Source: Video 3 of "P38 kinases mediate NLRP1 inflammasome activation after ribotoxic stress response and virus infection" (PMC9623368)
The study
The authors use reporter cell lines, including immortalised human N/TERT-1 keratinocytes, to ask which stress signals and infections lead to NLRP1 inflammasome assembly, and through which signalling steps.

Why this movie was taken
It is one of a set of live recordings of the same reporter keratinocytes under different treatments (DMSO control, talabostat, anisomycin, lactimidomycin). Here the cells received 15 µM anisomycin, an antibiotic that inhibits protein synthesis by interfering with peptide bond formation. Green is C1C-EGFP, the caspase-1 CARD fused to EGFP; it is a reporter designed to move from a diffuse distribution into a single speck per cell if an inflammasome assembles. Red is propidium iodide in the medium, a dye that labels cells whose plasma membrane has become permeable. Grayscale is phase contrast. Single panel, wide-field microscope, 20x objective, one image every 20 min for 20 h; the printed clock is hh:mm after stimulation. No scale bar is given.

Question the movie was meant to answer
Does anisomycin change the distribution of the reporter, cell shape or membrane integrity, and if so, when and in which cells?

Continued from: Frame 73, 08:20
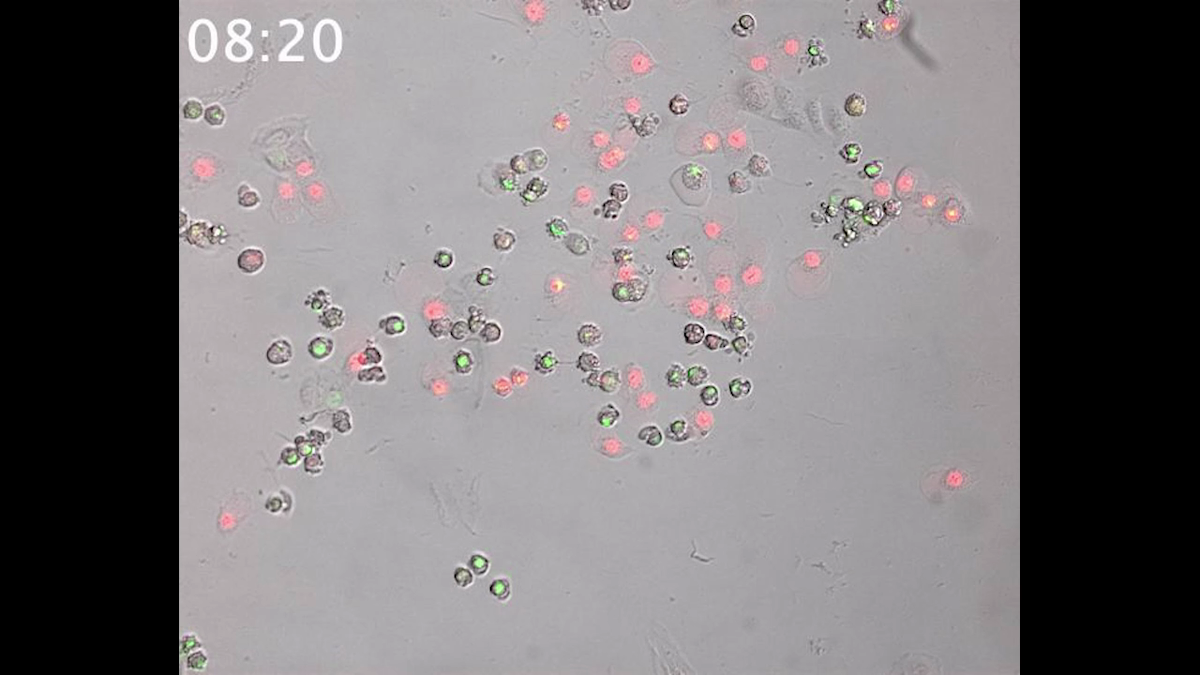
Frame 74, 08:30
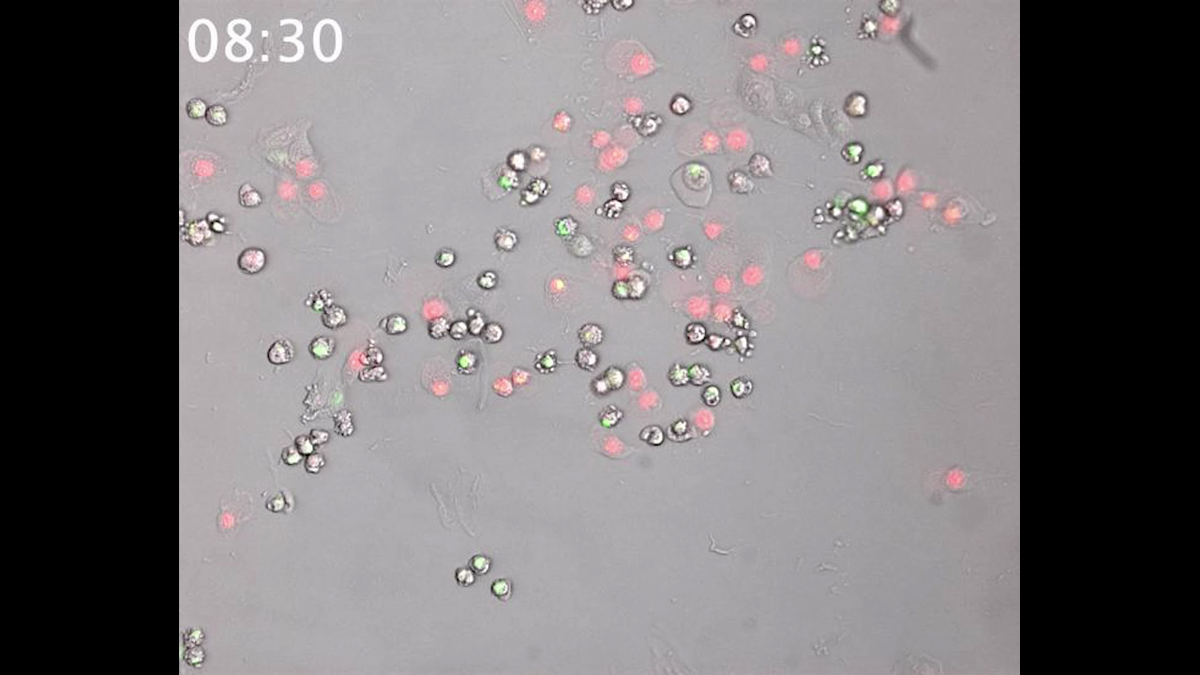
Both late processes claim another keratinocyte. In the small cluster at the upper left of the central patch, a contracted cell that was smooth, pale and largely dye-free at 08:20 is faintly propidium iodide-positive by 08:30, with a pale balloon beside its condensed body. This repeats the order seen in the earlier conversions, pallor before dye, and fits secondary lysis after volume control fails. Pallor does not set a fixed delay, though: another pale, rounded cell nearby still excludes the dye.

On the left, one of the last flat cells, with little clear reporter of its own, roughens and draws in within the ten minutes without dye uptake, so late contraction continues without detectable assembly.

The large cell with the reporter patch is unchanged: its granular body sits inside the wide balloon it has been inflating for more than two hours and does not stain strongly, so water has entered long before much dye. Focus has shifted, so dimmer C1C-EGFP in many rounded cells is not evidence of speck disassembly.

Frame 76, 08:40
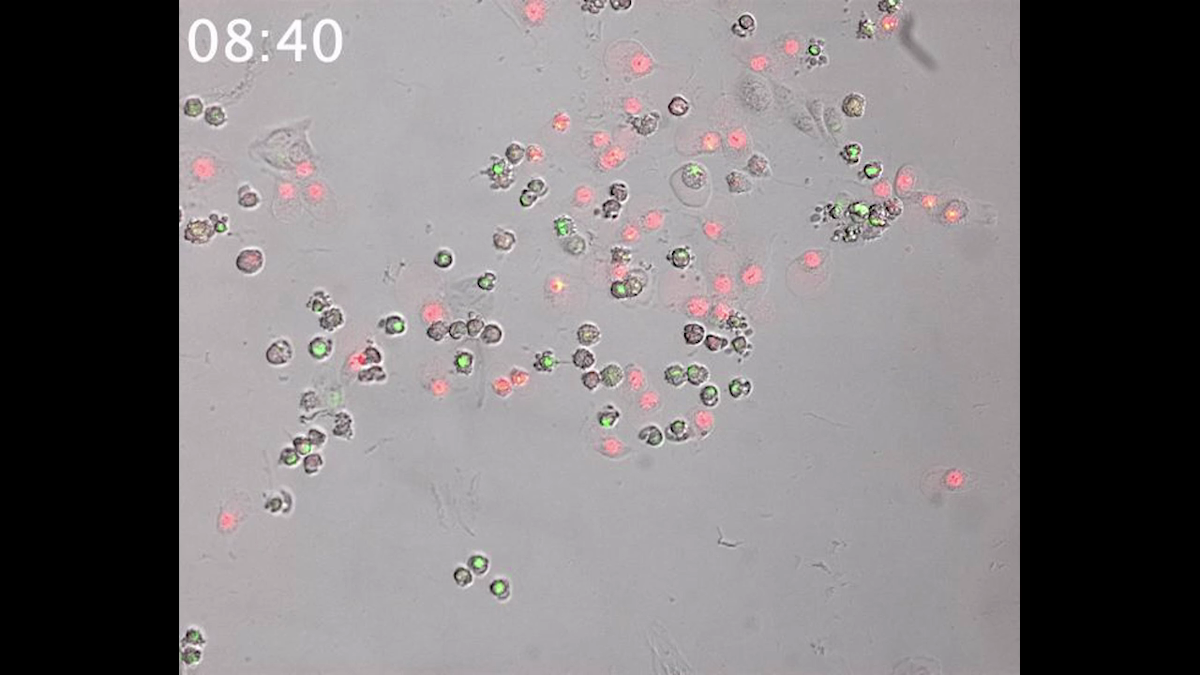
A late-holding keratinocyte joins the contracting fate beside one that had already assembled its reporter. In the small cluster at the upper left of the central patch, a flat, granular cell with little reporter and only faint dye still had a thin, spread sheet at 08:30. By 08:40 that sheet is gone and the cell is a blebbing mass pressed against its C1C-EGFP-positive neighbour, which had rounded up earlier and keeps its bright focus with no clear dye entry. The sheet most likely belonged to the reporter-poor cell, so this contraction needs no visible assembly. The probable driver is actomyosin contraction pulling in a cell whose adhesions are failing. A third cell there, faintly propidium iodide-positive at 08:30, now stains more clearly and has lost its balloon, so its secondary lysis advances. On the left, the roughened, reporter-poor cell finishes rounding.

The large reporter-bearing cell keeps its granular core within a wide balloon without strong dye entry. Its membrane has lifted from the cell body well before permeability fails.

With focus restored, compact C1C-EGFP is bright again in many rounded cells, so the 08:30 dimming was optical and the assemblies persist.

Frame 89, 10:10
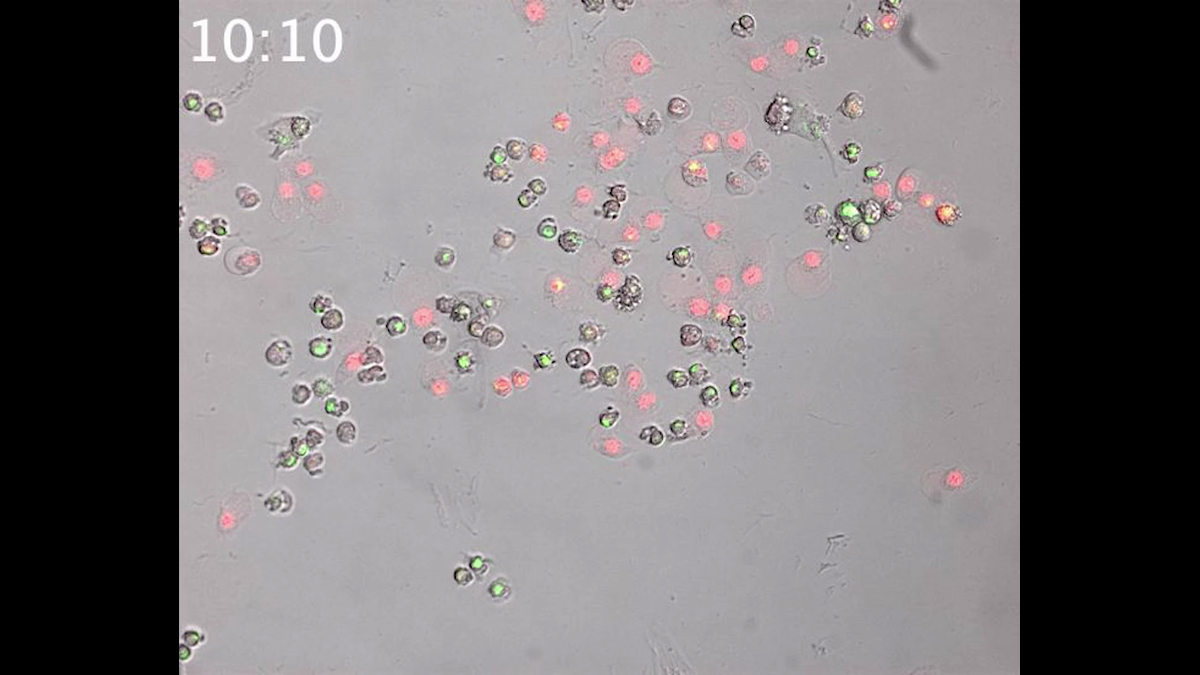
The large reporter-bearing keratinocyte finally lyses, nearly seven hours after it contracted and about four hours after its membrane began to balloon. Its clear margin widens while strong propidium iodide entry is held off through 10:00, then its core becomes clearly dye-positive by 10:10 with the C1C-EGFP patch still in place. Contraction, swelling and permeability are thus well-separated steps here. Ion-permeable damage too limited to admit much dye could explain the lag, but that is a guess. A contracted cell on the left also balloons by about 09:40 and holds only faint dye.

Most remaining spread cells contract instead. The broad granular cell at the upper right becomes a blebbing ball by 09:10, and a flat, diffuse-reporter cell on the left condenses its reporter as it rounds, so shrinkage may contribute. Beside the left-hand ghosts, one of the spindle cells blebs from 09:10, and a second, reporter-positive one draws in abruptly at 10:10 as its C1C-EGFP brightens. A pale central cell also contracts and blebs, so pallor alone does not predict lysis.

Contraction and dye exclusion are not inseparable: at the far right, an already dye-positive, spread cell pulls in by 09:00 and stains strongly. The blebbing cortex can apparently still contract as its barrier fails.

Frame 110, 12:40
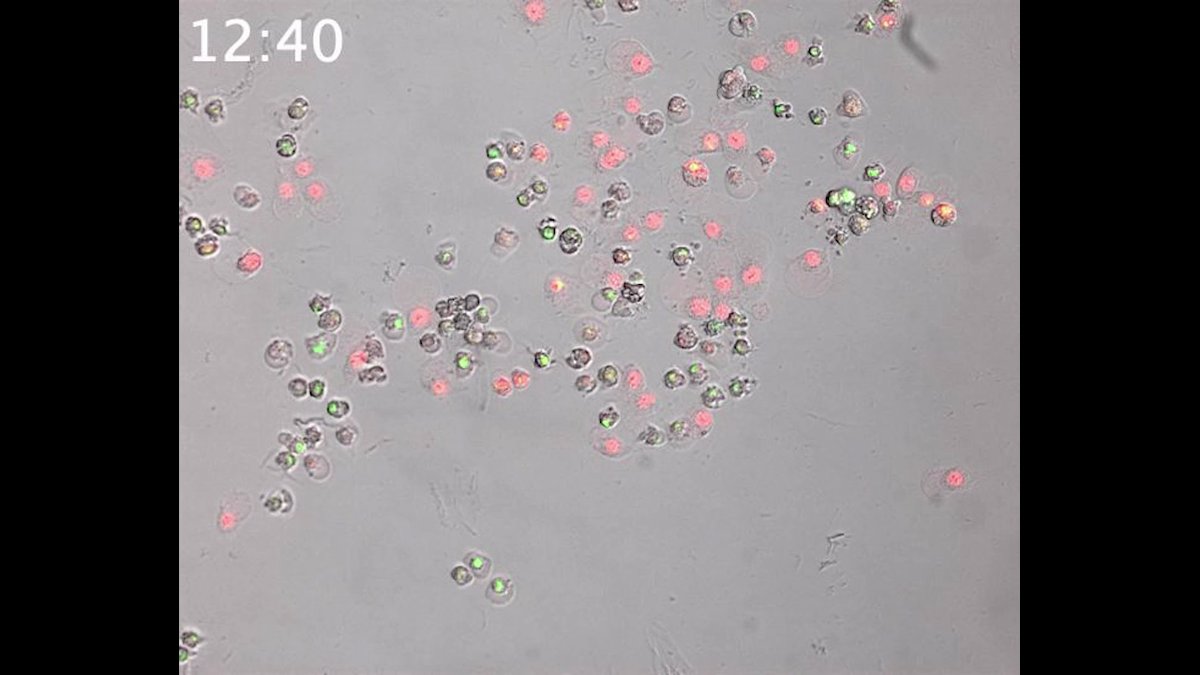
Nearly all attached cells have now contracted, and cells that contracted earlier continue to fail osmotically. Near the left-hand ghosts, the reporter-positive spindle cell pulls in its last tail by 11:10 without dye, but a reporter-poor flat cell beside it is still spread at 12:40, so sensitivity differs by many hours even between neighbours.

At the upper right, a group of about three spindle cells with weak reporter draws together by 11:00 as C1C-EGFP brightens and compacts. From 11:50 the mass comes apart into three compact, dye-free bodies, each carrying its own reporter patch. Because the group held about three nuclei and later three reporter foci while still spread, these bodies are most simply three contracted cells separating, rather than fragments of one cell, and each seems to have made its own assembly or concentrated its own pool.

Secondary lysis proceeds slowly. A cell beside the right-hand cluster pales, then is dye-positive by about 11:30; one of the central pale pair follows by 12:40. Reporter-positive cells at the lower centre and above the right-hand cluster balloon while still excluding dye. Ion imbalance as ATP falls, or small pores, could let water enter first. The reporter patches persist through this swelling.

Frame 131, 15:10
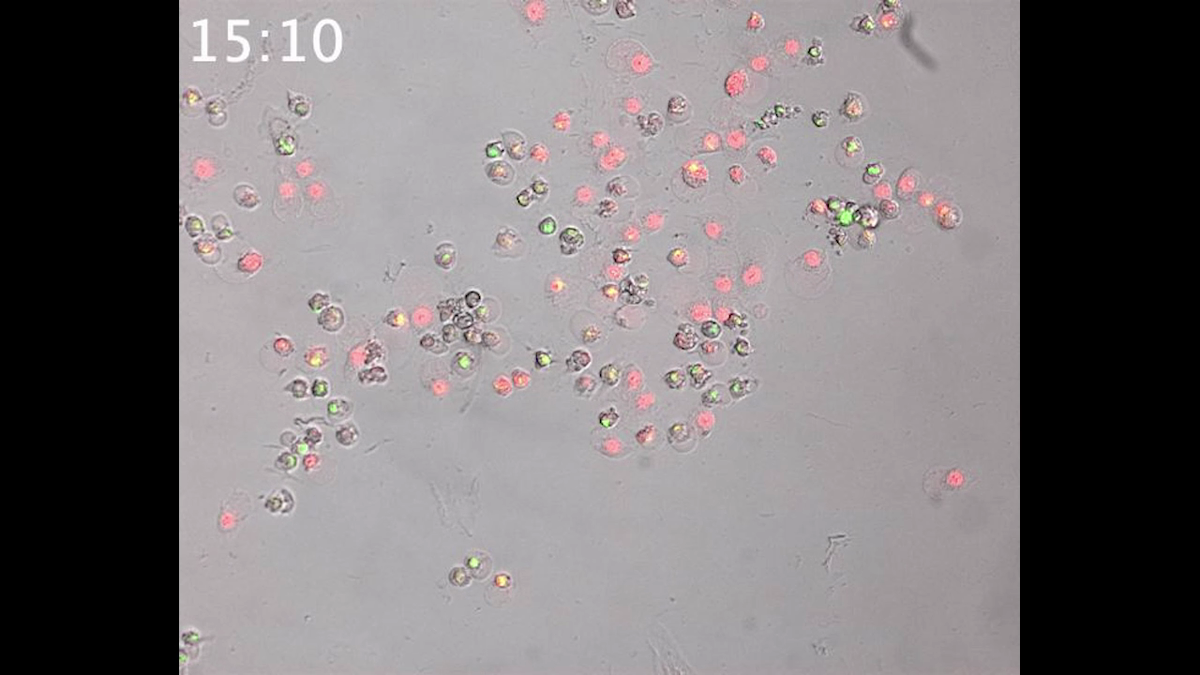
Secondary lysis is now the dominant process: with no phagocytes to clear them, contracted keratinocytes lose volume control and then their membrane barrier. Roughly ten more become clearly propidium iodide-positive. In the lower-centre trio, one reporter-positive cell inflates its balloon further at 13:10 and stains by 13:20, while its ballooned neighbour still excludes dye. A central blebbing cell goes pale by 13:30, balloons by 14:00 and stains from 14:20. The large lobed cell at the top swells into a smooth sphere by 14:00 and stains strongly by 14:40. NINJ1 drives final rupture of dying cells elsewhere (PMC9754625) and could do so here.

Compact C1C-EGFP survives permeabilisation in the lower-centre and central cells, as expected of an assembly too large to leak out.

The three contracted cells at the upper right follow a slower course. Two lie end to end by 14:00 as a knobbly, lobed chain, the third stays apart, and all keep their own reporter patch and exclude dye at 15:10. Beside the left-hand ghosts, the last flat cell shifts and lengthens from 14:30 but is still attached, so it has escaped both fates for 15 hours.

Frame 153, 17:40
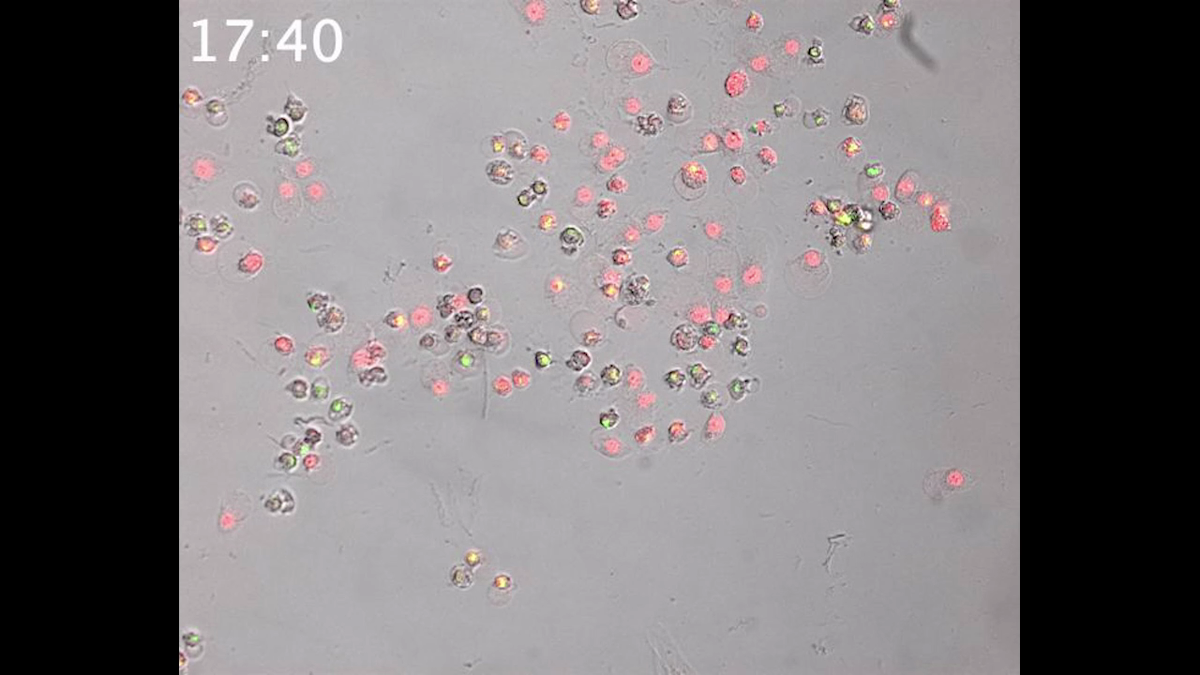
Secondary lysis keeps converting contracted keratinocytes, one by one, with roughly ten more becoming propidium iodide-positive. In the lower-centre trio, the ballooned cell that still excluded dye stains between 17:10 and 17:40 and its balloon disappears. A reporter-positive cell at the central patch's left edge balloons by 16:20, then is compact and dye-positive by 16:50. The ballooned cell above the right-hand cluster instead stains by 15:40 and keeps its thin balloon outline. Losing the balloon with dye entry suggests a tear that abruptly releases osmotic pressure, perhaps through NINJ1, whereas a balloon that outlasts staining suggests leakage through smaller pores first, as in many early ghosts.

These permeable cells retain a C1C-EGFP patch, overlapping dye, so assembly outlasts the membrane barrier.

The last spread cell, reporter-poor and beside the left-hand ghosts, contracts into a blebbing, dye-free ball at 15:30. No flat keratinocyte is now evident, so even the most resistant cell finally responded.

The three contracted cells at the upper right separate further and each begins to swell on its own; one is dye-positive by 16:50, while the other two carry clear balloons and still exclude dye. Independent swelling and staining supports the view that they are separate cells. Many other contracted cells still exclude dye, showing that this final step varies by hours between cells.

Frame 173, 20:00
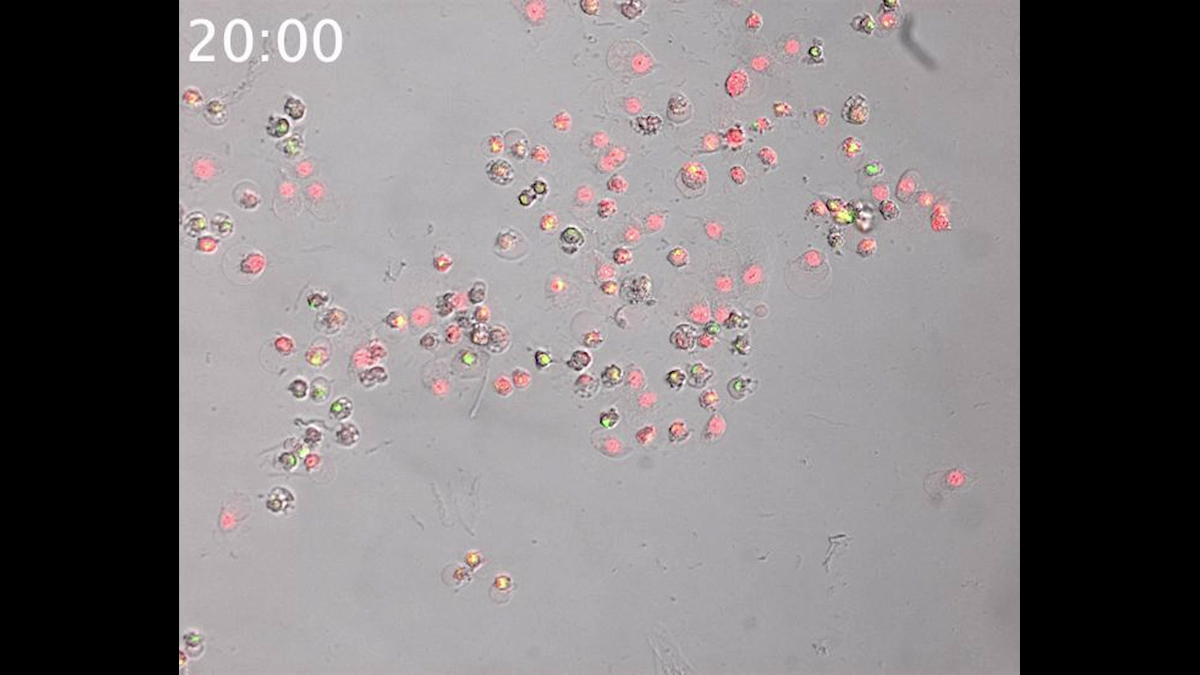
Secondary lysis continues at a slower pace, with perhaps six to eight more contracted keratinocytes becoming clearly propidium iodide-positive. The last dye-free member of the lower-centre trio stains from 19:50 and carries a pale balloon by 20:00. A ballooned, reporter-positive cell at the lower edge of the central patch loses its balloon as it stains by about 18:50, again suggesting abrupt rupture. The other two contracted cells at the upper right, ballooned and dye-free at 17:40, stain between 18:00 and 18:40 and their balloons shrink away, so all three of that group end in secondary lysis at separate times.

C1C-EGFP patches persist in permeable cells, while many contracted cells still exclude dye at 20:00.

Overall, the spread monolayer is lost: some cells lyse early, some after reporter assembly, and most contract first and leak hours later. In the DMSO recording cells stay spread for the same 20 hours, with only a few dye-positive bodies and no build-up of compact reporter, so these changes depend on the drug. That fits ribotoxic stress reaching the inflammasome alongside apoptosis-like death; in other keratinocytes anisomycin-induced gasdermin D cleavage requires NLRP1 (PMC11903881). This recording alone cannot show that NLRP1, ZAKα or p38 is responsible.

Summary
NLRP1 is a stress sensor whose freed CARD fragment seeds ASC and recruits caspase-1, which can open gasdermin D pores. C1C-EGFP reports the recruitment step, and propidium iodide reports membrane failure. At 00:00 most keratinocytes are spread, with diffuse or undetectable reporter and no clear dye entry. From about 01:30 scattered cells begin lysing, and the first balloon by 01:40 to 01:50. From 02:30 reporter gathers into compact foci, mostly between 03:30 and 05:00, and some of these cells then lyse, 20 to 100 minutes after assembly in the two clearest cases. Strongly dye-positive cells rise to about 38 by 05:00 and then hardly change until 07:30. Meanwhile, from 03:00, other cells contract and bleb without dye entry, from two to about forty by 05:50; the last flat cell contracts at 15:30. From about 07:20 contracted cells balloon or leak one by one, bringing the total of dye-positive cells to about 100, yet many still exclude dye at 20:00. This fits ribotoxic stress driving inflammasome assembly and pyroptosis-like lysis, alongside slower, apoptosis-like death followed by secondary lysis. The proteins responsible were not tested here.

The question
Yes: all three readouts change after anisomycin. Reporter is diffuse at 00:00 and compact in many reporter-positive cells by 05:00; the best single-focus transition runs from 02:50 to 03:10. Ballooned, dye-positive cells appear from 01:40 to 01:50 and are widespread by 03:20. Contracted, mostly dye-free cells dominate at 08:20, and many have become permeable by 20:00. Nearly every attached cell changes shape, but at different times. The DMSO movie shows none of this: cells stay spread, with only three to seven dye-positive bodies and no build-up of foci, so the drug is the cause. Lactimidomycin, another translation inhibitor, reproduces both fates, whereas in the talabostat field most cells stay spread; a single speck forms in one cell and is followed by ballooning lysis. Which cells assemble inflammasomes remains uncertain, because many have too little reporter to score and shrinkage can mimic concentration. Attributing the changes to NLRP1 needs genetic or inhibitor controls.

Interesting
1. Many early lytic cells are reporter-poor, whereas many reporter-bright cells contract. C1C-EGFP may compete with caspase-1 and divert pyroptosis; in other cells lacking gasdermin D, caspase-1 causes apoptosis and then gasdermin E-dependent lysis (PMC6505044). Confidence is low to moderate, since expression was not quantified, and two adjacent cells with small foci took different fates. Sort cells by reporter level, include the parental line, and measure cleaved caspase-1 and gasdermin D.

2. Membranes fail in different orders. In early cells I could follow, dye precedes the largest ballooning; many contracted cells swell first, one for about four hours before strong dye entry, and some lose the balloon as they stain. This suggests small pores first in one route, and ion imbalance then rupture in the other. I am fairly confident of the order, not the mechanism. Test gasdermin D, gasdermin E and NINJ1 knockouts with dyes of several sizes.

3. Reporter-poor cells also contract without detectable assembly. In other keratinocytes the ribotoxic toxin Portimine A activates caspase-3 and gasdermin E independently of NLRP1 (PMC11903881), which could explain this, as could loss of short-lived survival proteins. Missed specks are possible, so confidence is low. Stain endogenous ASC and active caspase-3, and compare NLRP1 and ZAKα knockouts with JNK and caspase-3 inhibition.

